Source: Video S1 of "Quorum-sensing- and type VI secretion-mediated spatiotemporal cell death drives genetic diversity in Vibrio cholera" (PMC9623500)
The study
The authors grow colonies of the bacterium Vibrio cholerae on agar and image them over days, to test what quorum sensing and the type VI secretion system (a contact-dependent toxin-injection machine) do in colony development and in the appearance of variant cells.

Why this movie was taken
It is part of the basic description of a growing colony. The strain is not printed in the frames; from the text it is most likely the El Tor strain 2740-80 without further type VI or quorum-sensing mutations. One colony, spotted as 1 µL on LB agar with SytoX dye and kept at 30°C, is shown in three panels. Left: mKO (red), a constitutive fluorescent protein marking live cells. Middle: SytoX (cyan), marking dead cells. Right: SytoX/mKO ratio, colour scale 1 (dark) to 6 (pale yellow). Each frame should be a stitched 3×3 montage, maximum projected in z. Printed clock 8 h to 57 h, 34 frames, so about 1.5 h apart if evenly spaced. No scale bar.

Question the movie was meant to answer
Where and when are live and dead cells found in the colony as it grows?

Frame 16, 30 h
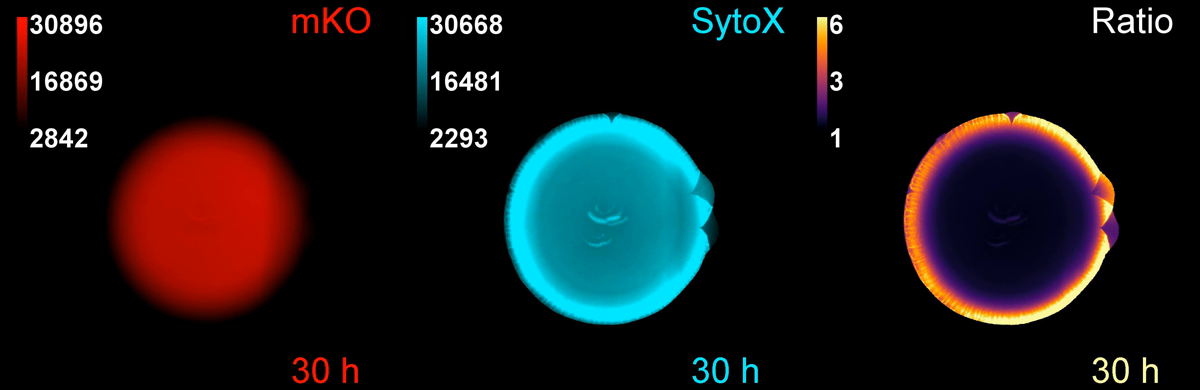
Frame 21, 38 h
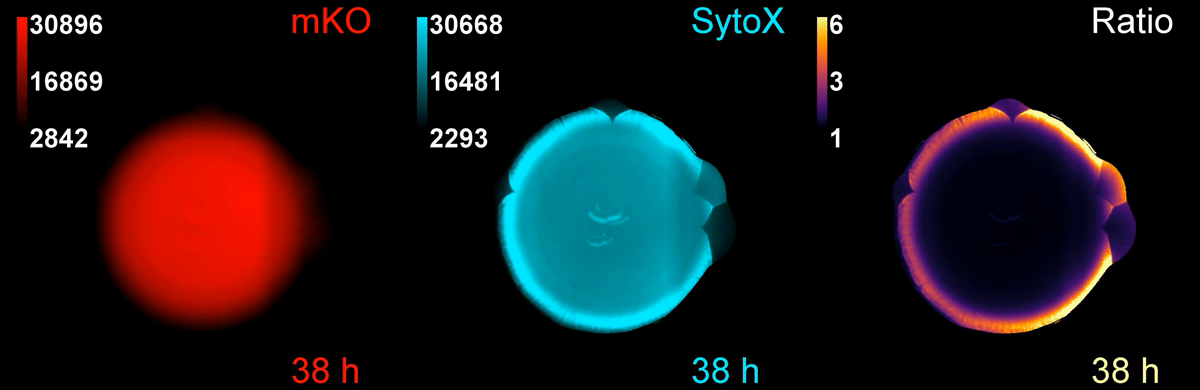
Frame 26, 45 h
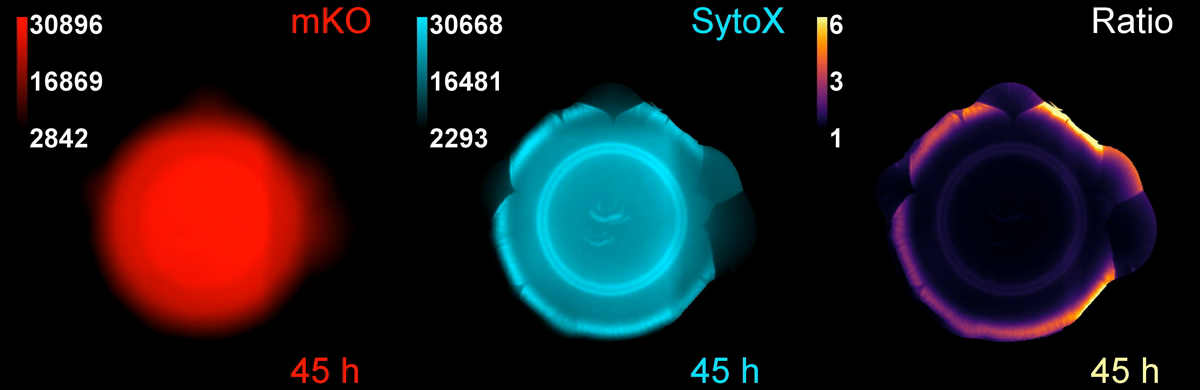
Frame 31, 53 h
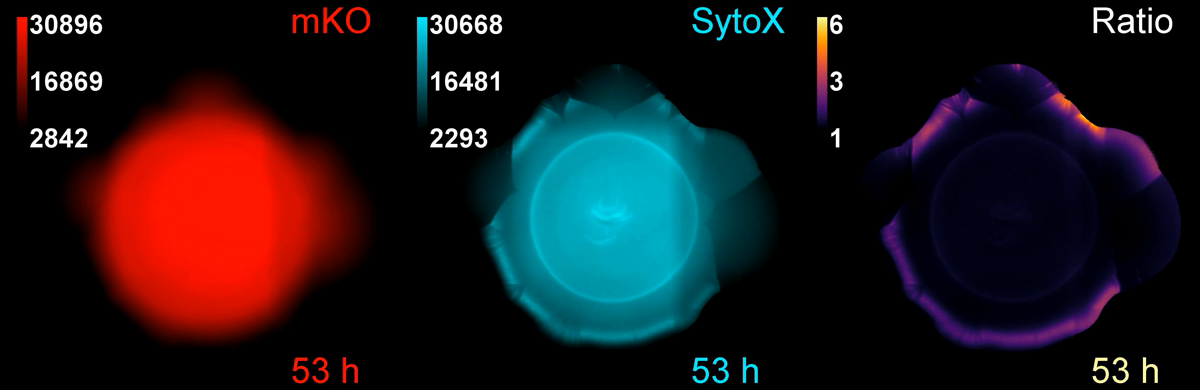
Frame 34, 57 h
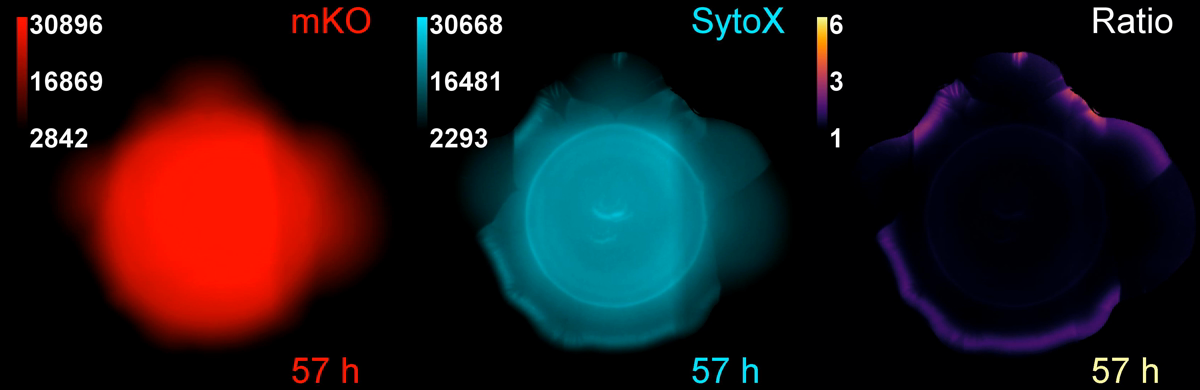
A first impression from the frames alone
A second death phase starts in place as a ring and sweeps inward with increasing speed. The frames show a faint SytoX ring at about 41 h around the whole circumference. It intensifies by 44 h, splits into a double band by 45 h, and its inner edge closes on the centre by about 51-53 h, gaining speed as it goes. The rim band meanwhile stays separate and is narrowing, so death does not spread in from the margin. Inference: near-synchronous onset and an accelerating inner front suggest that cells cross a pre-existing gradient threshold (oxygen, nutrient, pH, waste or autoinducer) almost together. Cell-to-cell killing passed on at a fixed rate should not accelerate. Type VI injection could still be how the cells die. A diffusing lytic signal or better dye access could look similar.

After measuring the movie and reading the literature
Second death ring sweeps inward, speeding up
In one ageing cholera-bacterium colony, a ring of dye-stained (dying or leaky) cells appears all around the old interior at about 41 h; one edge sweeps towards the centre, speeding up, while the other creeps slowly outward as a near-perfect circle.

No experiment here tests what times this event: there is no gas or nutrient map, no viability count and only one movie. What can be tested is the shape and speed of the front.

As the colony ages, the interior that was the original inoculum spot stains with SytoX a second time, separately from the rim. A thin circle of radius 70 px appears at about 41 h, just inside the 74.6 px footprint of the 8 h colony, around the whole circumference. By 45 h it has split. The inner branch moves at 3.3 px/h between radii 68 and 60 and 8.3 px/h between 52 and 40. It is faster inside in 15 of 15 arcs at all three thresholds, though these arcs belong to one front in one colony. Constant-speed synthetic waves at this sampling did not mimic it. Nearer the centre the frame interval is too coarse, and peak times even suggest slowing among the wrinkles.

The outer branch creeps out at 1.2-1.5 px/h. In a clean arc it seemed locked to the rim, but on retracking only 7 of 15 arcs keep a constant gap: the ring stays circular (SD 0.8 px) while the rim bulges with sectors (SD 7.5 px). Distance to the local edge therefore does not set it. The stain returns 91-99% of the way to baseline by 57 h, and mKO at r=76 px does not step down, in 15 of 15 arcs. The movie alone thus does not show lasting loss of cells.

The core event is not new. The paper names it Phase 2, describes ring onset and two-way wave-like spread from this movie, and shows three replicate kymographs. Its genetics show that Phase 2 needs the TseL toxin pair but not VasK, so injection is not how these cells die, against the first reader's allowance. The group's 2024 paper repeats the description. What I did not find stated is the change of speed and the return to baseline.

The best reading is a phase wave: cells cross a threshold in a smooth colony-scale field and TseL then acts without the machine (about 0.5, inferred). Media effects fit this. A relay in a graded medium, inherited inoculum geometry, and, for the outer branch, carriage by growth all remain open. Front speed in the replicate colonies, and cutting a colony ahead of the front, would help decide. Acceleration argues against a uniform relay but does not identify the gradient.

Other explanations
1) Self-propagating relay (diffusing lysis product or trigger wave). For: two-way spread from one ring, amplitude roughly constant, outer branch stays circular despite sectors. Against: inner and outer branches differ in speed (3-8 versus 1.2-1.5 px/h) and the inner one accelerates; graded excitability could allow this. About 0.25.
2) Spread by type VI injection. Against: Phase 2 unaffected in delta-vasK. About 0.02.
3) Transient permeability, dye access or DNA turnover with little lasting death. For: stain returns 91-99% to baseline and mKO does not step down, 15 of 15 arcs each. Against: requires TseL, a phospholipase toxin. Compatible with the main reading; about 0.3.
4) Outer branch is stained material carried outward by growth. For: speed similar to the rim in clean arcs, stays circular. Against: two central wrinkle groups separate by under 0.5 px; no mid-zone landmark could be followed, so not excluded. About 0.35 for the outer branch only.
5) Geometry inherited from the inoculum spot sets the ring. For: ring starts 4 px inside the footprint and is circular. About 0.25 for the start position; untested.
6) Stitch, focus or display artefact. Against: circular across the seam, in printed replicates, genotype-dependent. Under 0.03.

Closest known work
Nearest: PMC9623500 (source, opened): same ring and two-way wave, same movie. Left as new: the measured change of speed, the circular outer branch, and the return of stain to baseline without mKO loss; all from one colony.
PMC11573629 (opened by passages): same group, 2024; 'ring at ~44 h, over the next ~6 h' inward and outward, also in luxO and hapR strains; no speed or cause in passages read.
PMC12919038 (opened by passages): B. subtilis sporulation wave follows the past path of the colony edge, nutrient-dependent model; a partial parallel, and sporulation, not death.
PMC11639682 (abstract only): ferroptosis trigger wave in human cells at constant speed; contrast.
PMC11237086 (abstract only): apoptotic trigger waves in frog extract; contrast.

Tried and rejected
Claim that the outer branch keeps a fixed distance behind the rim: looked exact in one clean arc (48-50 px), but the last two frames sat at the search limit and only 7 of 15 arcs hold it when retracked; withdrawn as a general claim. A fixed time lag behind the rim is not supported either: it rises in most arcs, for example 38.0 to 42.3 h, and falls in one. Peak-time speeds are noisy. First synthetic control was too noisy and misread a constant wave; repeated with noise nearer that measured; there the accelerating wave met the strict two-speed rule with one template only (1.0 versus 0.0), though it still accelerated with the other. Rim speed over all angles was spoiled by sectors, text and clipping. Mid-zone texture tracking could not test advection. v proportional to 1/r fits worse than a Bessel gradient. Literature searches found no other accelerating bacterial death wave; titles and abstracts only.

